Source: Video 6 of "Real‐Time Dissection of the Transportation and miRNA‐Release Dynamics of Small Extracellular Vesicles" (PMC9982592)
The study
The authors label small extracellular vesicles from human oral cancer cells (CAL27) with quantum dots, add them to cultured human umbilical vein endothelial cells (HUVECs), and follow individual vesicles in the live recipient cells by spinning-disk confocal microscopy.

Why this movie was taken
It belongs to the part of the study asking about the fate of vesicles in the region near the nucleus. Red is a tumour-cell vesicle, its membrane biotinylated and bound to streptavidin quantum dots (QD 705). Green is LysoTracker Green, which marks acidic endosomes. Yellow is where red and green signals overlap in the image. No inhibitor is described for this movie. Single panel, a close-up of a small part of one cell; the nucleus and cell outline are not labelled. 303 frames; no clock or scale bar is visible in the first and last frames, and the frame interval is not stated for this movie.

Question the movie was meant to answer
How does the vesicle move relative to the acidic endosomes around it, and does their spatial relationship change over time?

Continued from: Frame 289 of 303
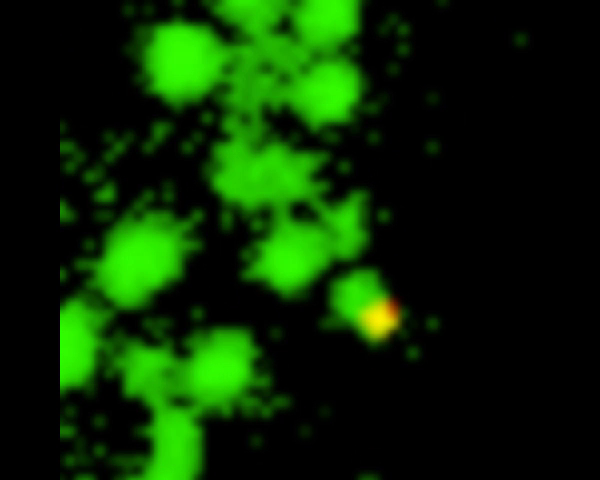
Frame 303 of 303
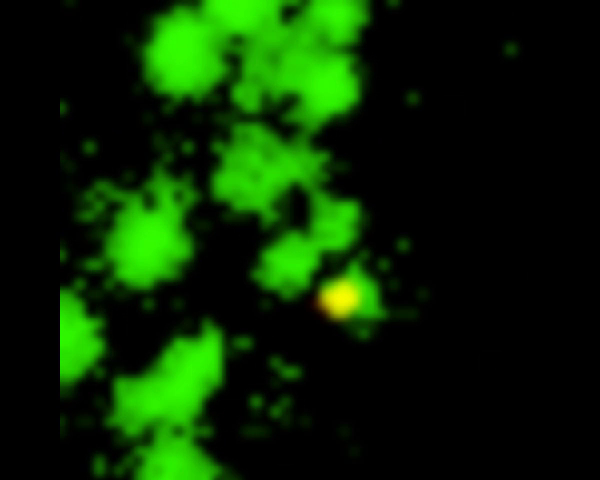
The vesicle's carrier crosses the freed acidic endosome from its outward flank to the side facing the former companion, and the movie ends with their most complete overlap. The carrier first lingers at the outward flank, where LysoTracker weakens along its outer edge at frames 295–297 but still covers about nine-tenths of the vesicle signal, so the association dips without breaking. The endosome then stretches toward its acidic neighbour at 298, and the carrier makes its largest step between about 299 and 302. This again fits motor pulling on a flexible attachment.

LysoTracker covers nearly all the vesicle signal in every frame of this interval, even after the carrier has passed to the other edge, and by 301–303 the vesicle coincides with the brightest part of what remains of the endosome. This continuous coverage, unbroken since frame 285, is unlike the earlier on-and-off contacts. It makes entry into a shared acidic lumen, or acidification of the carrier, more plausible than before. Stacking in depth remains possible, and the movie stops too soon to show that they stay together. Overall, the movie supports repeated, reversible contact ending in close association, without proving fusion.

In the lower cluster, the bodies regroup into one tilted mass by 298–303, a candidate for fusion that overlap could mimic.

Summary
A tumour-cell vesicle inside an endothelial cell makes repeated, reversible contacts with acidic endosomes and ends closely associated with one of them. In other cells, such vesicles are endocytosed, carried by motors toward the nucleus and delivered when their carrier matures or meets acidic endosomes; delivery to lysosomes there involves tethering followed by kiss-and-run or full fusion (PMC8186482).

The vesicle begins against one endosome, moves with it until about frame 30, then parts from it by 50. Its carrier dwells outside detectable acid, returns by 88 and lets go by 108. Acidic endosomes dock nearby at 115 and look merged by 125, but separate again around 141–154, so overlap alone had probably imitated fusion. The endosome freed by that separation becomes the vesicle's main partner, while itself touching its former partner and leaving it several times (176–178, 194, 223–228, 239–244). Vesicle and endosome touch, part and partly move together, most clearly around 168–192. From 213 they are mostly in contact, with gaps or near-gaps at 224, 236–239 and 273–279, and the carrier pivots around the endosome, possibly on a flexible tether. LysoTracker overlap comes and goes until 284, then covers at least four-fifths of the vesicle signal in every frame from 285 to 303, with only a slight dip around 295–297.

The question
The movie answers this largely for position and only partly for fate. The vesicle's spatial relationship with acidic endosomes clearly changes: edge contact (frame 1), separation (50, 108), touch-and-part visits (141–167), renewed contact with fluctuating overlap (213–284), and sustained, near-complete overlap (285–303). Neighbouring organelles often move differently, so shared flow explains little of this. LysoTracker signal over the field falls by about 40% during the movie, so the late overlap is not a general brightening; this fading may also make some organelles look more separate.

Whether the vesicle enters an acidic lumen remains open. The last 19 frames look like the study's companion movie of vesicles in acidic endosomes (Video S7), where most quantum-dot signal is also covered, though display settings may differ. Stacking in depth could produce the same picture, and the movie ends before stability can be judged. Late overlap mostly follows how close the two centres are, but not only: similar spacing gave little overlap at 284 and complete overlap at 287. A vesicle outside LysoTracker is not necessarily outside lysosomes, because some storage lysosomes elsewhere are near neutral (PMC5026700). With no time or distance scale here, speeds cannot be given, and one vesicle cannot show what is typical.

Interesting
1. The carrier swings around the endosome while staying near it, reaching almost the opposite side (frames 267–289). This could mean a membrane contact or tether with motors pulling on each body. Moderately sure of linked motion around 168–192; later the two often move in different directions at a kept contact, so unsure of the tether. Test: depolymerise microtubules, inhibit dynein, or deplete HOPS or Rab7, with fast 3D imaging.

2. LysoTracker brightens on the vesicle's far side from the endosome at frames 213–217, where the endosome shows almost none at the same distance on most other sides, so contact blur explains it poorly. Flecks at 183–186 are weaker and less certain. The carrier might acidify intermittently, or hold a small acidic neighbour. Low to moderate confidence. Test: pair a pH-sensitive and a pH-insensitive label on the vesicle, with and without bafilomycin.

3. Endosomes that look merged at frame 125 become two by 145–154, with a thin, inconstant link, and the freed one later bridges to its partner and lets go again. This could be kiss-and-run or fusion followed by fission, but simple overlap is at least as likely. Test: load separate endosome populations with different dextrans, label their membranes and look for content mixing in 3D.

